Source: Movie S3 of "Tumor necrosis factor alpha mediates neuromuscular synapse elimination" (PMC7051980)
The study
The authors ask whether the cytokine TNFα has a role in the postnatal removal of surplus motor axon inputs at the mouse neuromuscular junction. Part of the work uses cultured muscle cells to test whether TNFα release depends on muscle activity.

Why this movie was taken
C2C12 myotubes (mouse muscle line) were co-transfected with TNFα-pHluorin and ChR2-mCherry, a light-gated cation channel fused to a red fluorescent protein. Blue light (about 470 nm; 2 Hz, 5 ms pulses, 10 pulses, 60 s interval) was used to open ChR2 and activate the cell. This movie shows only the mCherry channel (543 nm excitation, 570-620 nm emission), which reports ChR2-mCherry; the pHluorin channel is in a separate movie. Single panel, laser scanning confocal, live imaging. Colours are a pseudo-colour intensity scale (bar 0-255: black and blue low, green middle, red to pale high), not different markers. The methods state one picture per second; no clock is printed, and the moment of stimulation is not marked. The red scale bar is unlabelled (10 µm in the related figure).

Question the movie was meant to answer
Does the ChR2-mCherry signal in the myotube change over the recording with blue-light stimulation, and if so how and where?

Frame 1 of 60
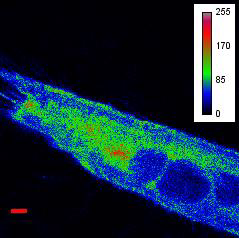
This C2C12 myotube is a syncytium made by fusion of myoblasts, and at least three rounded nuclei sit close together in its shared cytoplasm, excluding nearly all the ChR2-mCherry. That exclusion fits a membrane protein made on the ER and passed through the Golgi to the surface. Much of the channel appears to be still inside the cell: mCherry is spread through the cytoplasm, with only short stretches of stronger signal along the edge. The strongest patch abuts one nucleus, with smaller ones nearby and toward the tapered end; these are probably Golgi, dense ER or lysosomes, where mCherry survives acid, but no organelle marker is present to tell.

Only channels in the surface membrane should depolarise the cell. Blue light lets cations in through them, and in muscle, depolarisation can trigger calcium release from the sarcoplasmic reticulum and contraction. The experiment asks whether such activity drives TNFα release, which pHluorin would report by brightening as vesicles open to neutral medium. mCherry is largely insensitive to pH and does not sense voltage, so here it reports where and how much channel is present, and can reveal movement, focus drift or bleaching. The myotube is extended and intact; one frame cannot show whether it has been stimulated.

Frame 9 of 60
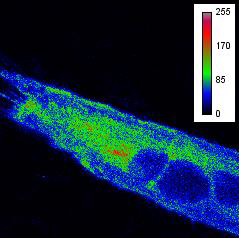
The myotube holds its shape over this interval, nominally about 8 s, and its ChR2-mCherry keeps the same distribution while fading very slightly. The edges and nuclei stay in place, with no lasting shortening. The signal drifts down by about 3-5% across middle and ends alike, which fits mild bleaching by the imaging light better than loss of channel protein. The strong patch beside the nucleus and the smaller ones between nuclei and near the tapered end persist in place. That suits anchored compartments such as Golgi or perinuclear ER better than individual fast-moving vesicles, though clustered lysosomes remain possible. The slightly crisper seam between two nuclei and surface stretches are small enough to be noise or a slight focus shift, so they are not evidence of channel delivery to the membrane.

This stillness does not show whether blue light has arrived. Depolarisation would not itself change mCherry, immature myotubes may lack the sarcomeres to contract, and a brief twitch could fall between one-second samples. So far, the channel supply and cell position give a nearly steady reference for the pHluorin recording.

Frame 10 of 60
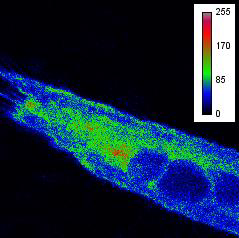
The myotube shows no clear response over this nominal one-second step. Its edges and nuclei stay in place, the tapered end does not shorten, and ChR2-mCherry keeps the same overall level and distribution. The strong perinuclear patch and the small one between nuclei also persist, so there is no sign of the channel pool being moved or lost.

The seam between the two nuclei and parts of the surface signal look less crisp than a moment ago, while the smaller nucleus has a slightly broader dim outline and fine strands at the tapered end stand out a little more. Such mixed changes fit pixel noise or a very small focus shift better than membrane trafficking, and the seam's fading supports the earlier decision not to read its sharpening as channel delivery. Channel opening could still be occurring unseen, since gating changes ion flow without changing mCherry brightness.

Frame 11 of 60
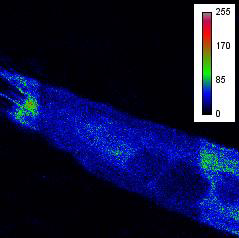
The myotube has abruptly lost nearly 60% of its ChR2-mCherry signal along its middle stretch, while the tapered end and the cytoplasm around the farthest nucleus stay about as bright as before. The loss stops at nearly straight borders that cut across cytoplasm and surface alike, which no organelle or membrane boundary would explain. Most likely, intense light confined to this region, probably the blue stimulus, bleached mCherry or drove it into a reversible dark state. The channel protein itself is probably still there: the perinuclear patch loses a similar fraction yet remains the brightest spot within the dimmed zone.

Focus drift, contraction or export should not produce such borders, and the cell outline and nuclei hold their places. The sharp edges also suggest little exchange of channel across them so far. mCherry is therefore no longer a steady reference here. Light probably reached ChR2 in this zone: in the paired recording of the same cell, TNFα-pHluorin brightens at this same step and within the same straight borders. Neither change alone proves depolarisation; later frames can test for mCherry recovery.

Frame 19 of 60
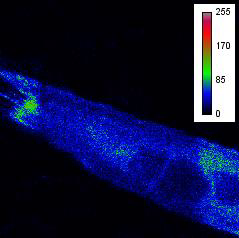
The myotube is beginning to mix its bleached and unbleached ChR2-mCherry, but only near the borders of the lit zone. Over these nominal 8 s, the straight edge beside the farthest nucleus softens into a gradient: cytoplasm just inside the dimmed zone gains a little signal, while the bright cytoplasm just outside loses some. The border at the tapered end blurs less, and its brightest patch fades slightly, through exchange or imaging bleaching. This slow, edge-first spread fits lateral diffusion of a membrane protein, probably through continuous ER and surface membrane; freely soluble mCherry should cross much faster.

The middle stretch stays dim, and its perinuclear patch shows no clear recovery. That favours lasting bleaching over a quickly reversible dark state, which should brighten throughout the zone. My earlier inference of little exchange therefore held only for the first moments. No second drop or lasting shortening appears, so contraction remains unsupported and depolarisation untested.

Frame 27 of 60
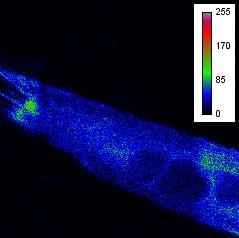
The myotube is still redistributing its remaining ChR2-mCherry, but slowly, while its unbleached ends go on fading. Over these nominal 8 s the tapered end loses about 5% and the cytoplasm around the farthest nucleus about 2%. At the tapered end, strands, rim and bright patch core dim by similar fractions, so the patch stays brightest without evidence that it holds its channel more tightly. Near the farthest nucleus the border stays a soft gradient and moves little. The bleached cytoplasm just inside the tapered end gains perhaps 3%, which fits channel entering from the unbleached side. Exchange can therefore explain part of the fading at the ends, but bleaching by the imaging light, already seen before the drop at a similar pace, may explain most of it.

The middle stretch and its perinuclear patch remain far below their level before the drop. This continued lack of uniform recovery strengthens the case for lasting bleaching with slow lateral exchange, rather than a short-lived dark state. The cell outline and nuclei hold their places, so there is no sustained contraction, and no second drop appears. With a 60 s interval between stimuli, none need be expected yet, so this calm does not tell us whether the channels opened.

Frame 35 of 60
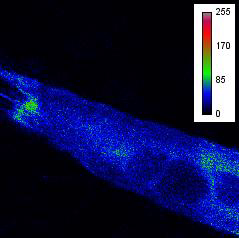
The myotube continues to exchange and lose ChR2-mCherry slowly outside the bleached zone. Over these nominal 8 s, the tapered end dims by about 4% and the cytoplasm around the farthest nucleus by about 3%, small changes that become clear only when averaged over many cell areas. The strong patch at the tapered end looks slightly smaller as it fades with its surroundings. The border beside the farthest nucleus widens a little further, more slowly than at first. Slowing is what diffusion predicts: once the steep edge has become a shallow gradient, less unbleached channel crosses per second. Because the ends were fading at a similar pace before the drop, imaging bleaching probably causes much of the loss there.

In the bleached middle stretch, the total signal is flat. The perinuclear patch looks a little more compact in the later part of the interval, while the cytoplasm around it stays dim. A slight focus change or noise could do this, so I would not call it recovery. The seam between the nuclei comes and goes, again without a trend. No sustained shortening or second drop appears, and channel opening remains untested in this channel.

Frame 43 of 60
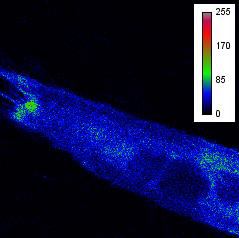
The myotube changes little over this interval, and its ChR2-mCherry is still not recovering in the bleached middle stretch. About 32 s after the drop, nominally, the channel's signal there remains far below its starting level, so a dark state lasting only seconds looks still less likely, though a slower one is not excluded. The perinuclear patch is now broader and grainier, so its earlier compact look was not the start of channel re-entering that compartment; focus or noise explains it better.

Beside the farthest nucleus, the cytoplasm just outside the bleached zone is about 5% dimmer and a strip just inside may be slightly brighter, consistent with slow exchange, while the soft border hardly advances. Farther out, both ends lose only 1-2%. The tapered-end patch stays brighter than the membrane around it simply because it started brighter: both have faded in proportion since the drop, so this does not show a compartment that exchanges channel unusually slowly. The nuclei and outline hold their places, so no sustained contraction appears, and without a second drop there is no sign of another light exposure.

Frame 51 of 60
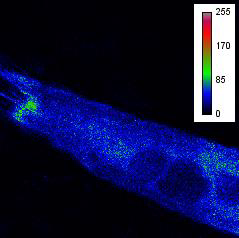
The myotube's bleached middle stays at its plateau, while its unbleached ends keep fading slowly, by about 3% each over these nominal 8 s. About 40 s after the drop, the bleached middle stretch is still far below its starting level, so unbleached channel is not refilling it at a visible rate, either by long-range diffusion or by new synthesis. Synthesis would be too slow anyway, since mCherry folding and maturation take many minutes.

The perinuclear patch looks a little more compact again and the smaller nucleus has a clearer outline, but both alternate through the interval, as does the seam between the farther nuclei. They fit noise or small focus shifts, not trafficking. The cytoplasm beside the farthest nucleus is marginally dimmer, and the tapered-end patch remains the brightest spot there although it fades with its surroundings. Dimming of both ends while the middle holds level fits imaging bleaching plus a little residual exchange near the borders. The outline shows no sustained contraction, and no second drop marks another light exposure.

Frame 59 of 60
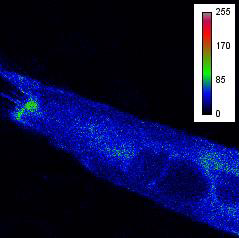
The myotube ends this stretch much as it began in its bleached middle, while its unbleached ends lose a little more ChR2-mCherry. Over these nominal 8 s the tapered end dims by about 5% and the cytoplasm around the farthest nucleus by about 2%, which imaging bleaching and residual exchange could explain. The nuclei and outline keep their places.

Almost 50 s after the drop, the middle stretch remains far below its starting level. So the channel signal changed once abruptly and locally, then evened out only near the borders, over a slow fade of the ends. Lasting bleaching with slow membrane exchange still explains this best, though a long-lived dark state is not excluded.

One caution on the blue-light link: ten pulses at 2 Hz span about 4.5 s, yet the drop fell within one frame step, so imaging probably paused during the train, or another intense exposure was responsible. Either way, dimmed mCherry marks illumination rather than channel opening; activation and TNFα release need independent evidence such as electrical recording and a pHluorin control without ChR2-mCherry.

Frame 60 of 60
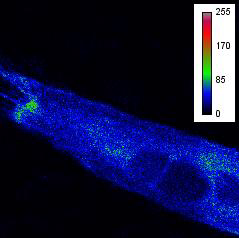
The myotube makes no clear change in its ChR2-mCherry over this last nominal second. A thin line of signal again shows between the two neighbouring nuclei, probably ER and nuclear-envelope membrane squeezed into the narrow gap. It has come and gone throughout, so it is flicker or a slight focus shift, not channel delivery. The perinuclear patch and the tapered-end patch look grainier but stay where they were, and the nuclei and outline show no shortening.

The recording therefore ends with the middle stretch still dim, about 50 s after the drop, and with no second drop. Over the whole movie, no region rose above its starting channel signal. The middle fell once, within a straight-edged zone; afterwards only strips just inside the borders regained much, about 10% of their dimmed level, while the ends faded by roughly 14-22%. This fits local photobleaching of slowly mobile membrane protein, with milder bleaching by the imaging light. Any brightening of TNFα-pHluorin would thus not be explained by a matching gain in mCherry, but whether the channels opened remains unseen here.

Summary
This C2C12 myotube is a multinucleate cell carrying ChR2-mCherry, a membrane protein, along its surface and in internal pools, probably ER and Golgi, that leave the nuclei dark. Times are nominal. For the first 9 s the channel's distribution held steady while its signal faded by about 3-6%, probably from imaging. At about 10 s, within one frame step, the middle stretch lost nearly 60% of its mCherry signal. The loss ended at straight borders crossing cytoplasm and surface alike, while both ends stayed bright. That pattern fits photobleaching in a lit region, probably by the blue stimulus, rather than loss of channel protein.

Afterwards the border beside the farthest nucleus softened, fastest in the first 8 s and ever more slowly to the end, as bleached and unbleached channel mixed. Strips just inside the borders regained about 10% of their dimmed level, but the middle as a whole only 1-2%. The unbleached ends faded steadily, by about 22% at the tapered end and 14% around the farthest nucleus. At 59 s the middle remained far below its start. Outline and nuclei kept their places, showing no sustained contraction.

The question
Yes, the signal changes: ChR2-mCherry falls abruptly in the myotube's middle stretch between frames 10 and 11, with both ends initially spared. It stays low to frame 60, apart from slow exchange at the borders. No increase above the starting level appears.

The movie answers how and where clearly, and blue light is the likely cause. In the paired recording of this cell, TNFα-pHluorin changes at the same frame and within the same borders. In the study's companion mCherry movie, a stimulated myotube also dims abruptly and stays dim, while a neighbouring myotube shows no such drop. Still, stimulation is unmarked, this movie has no unstimulated control, and a 4.5 s train does not fit into one frame step unless imaging paused. Dimmed mCherry does not show that ChR2 opened, that the cell depolarised, or that TNFα was released.

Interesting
1. The channel exchanges slowly across the borders. Much of it may be in poorly connected or crowded membranes. Confidence is moderate, since imaging bleaching may hide some refilling and a lasting dark state could also keep the zone dim. Bleaching defined regions in cells with ER and surface markers, followed for minutes, would test this.

2. The paired TNFα-pHluorin signal rises where mCherry is lost: it stops at the same straight borders and follows local mCherry loss more closely than its own starting pattern. That could be release driven by local channel opening, but also an optical effect of bleaching, such as relief of energy transfer or a green mCherry photoproduct. Confidence in the match is high, in its cause low. In other ChR2-expressing C2C12 myotubes a local light spot raised calcium through the whole cell in under 25 ms [PMC5593883], so a response confined to the lit zone needs explaining. Light on cells with pHluorin plus mCherry but no working channel would test this.

3. The tapered-end and perinuclear patches persist as bright spots, probably Golgi, dense ER or lysosomes. The tapered-end patch fades in proportion to its surroundings, so I see no sign that it retains channel more tightly. Organelle markers and surface labelling of ChR2 would identify these pools and measure the usable surface fraction.

4. The myotube shows no sustained shortening after the presumed stimulus. C2C12 myotubes often lack mature sarcomeres [PMC4650824]; this one may also have too little surface channel, twitch between samples, or not have depolarised. Confidence in any one cause is low. Fast calcium imaging, electrical recording and sarcomere staining would separate these.

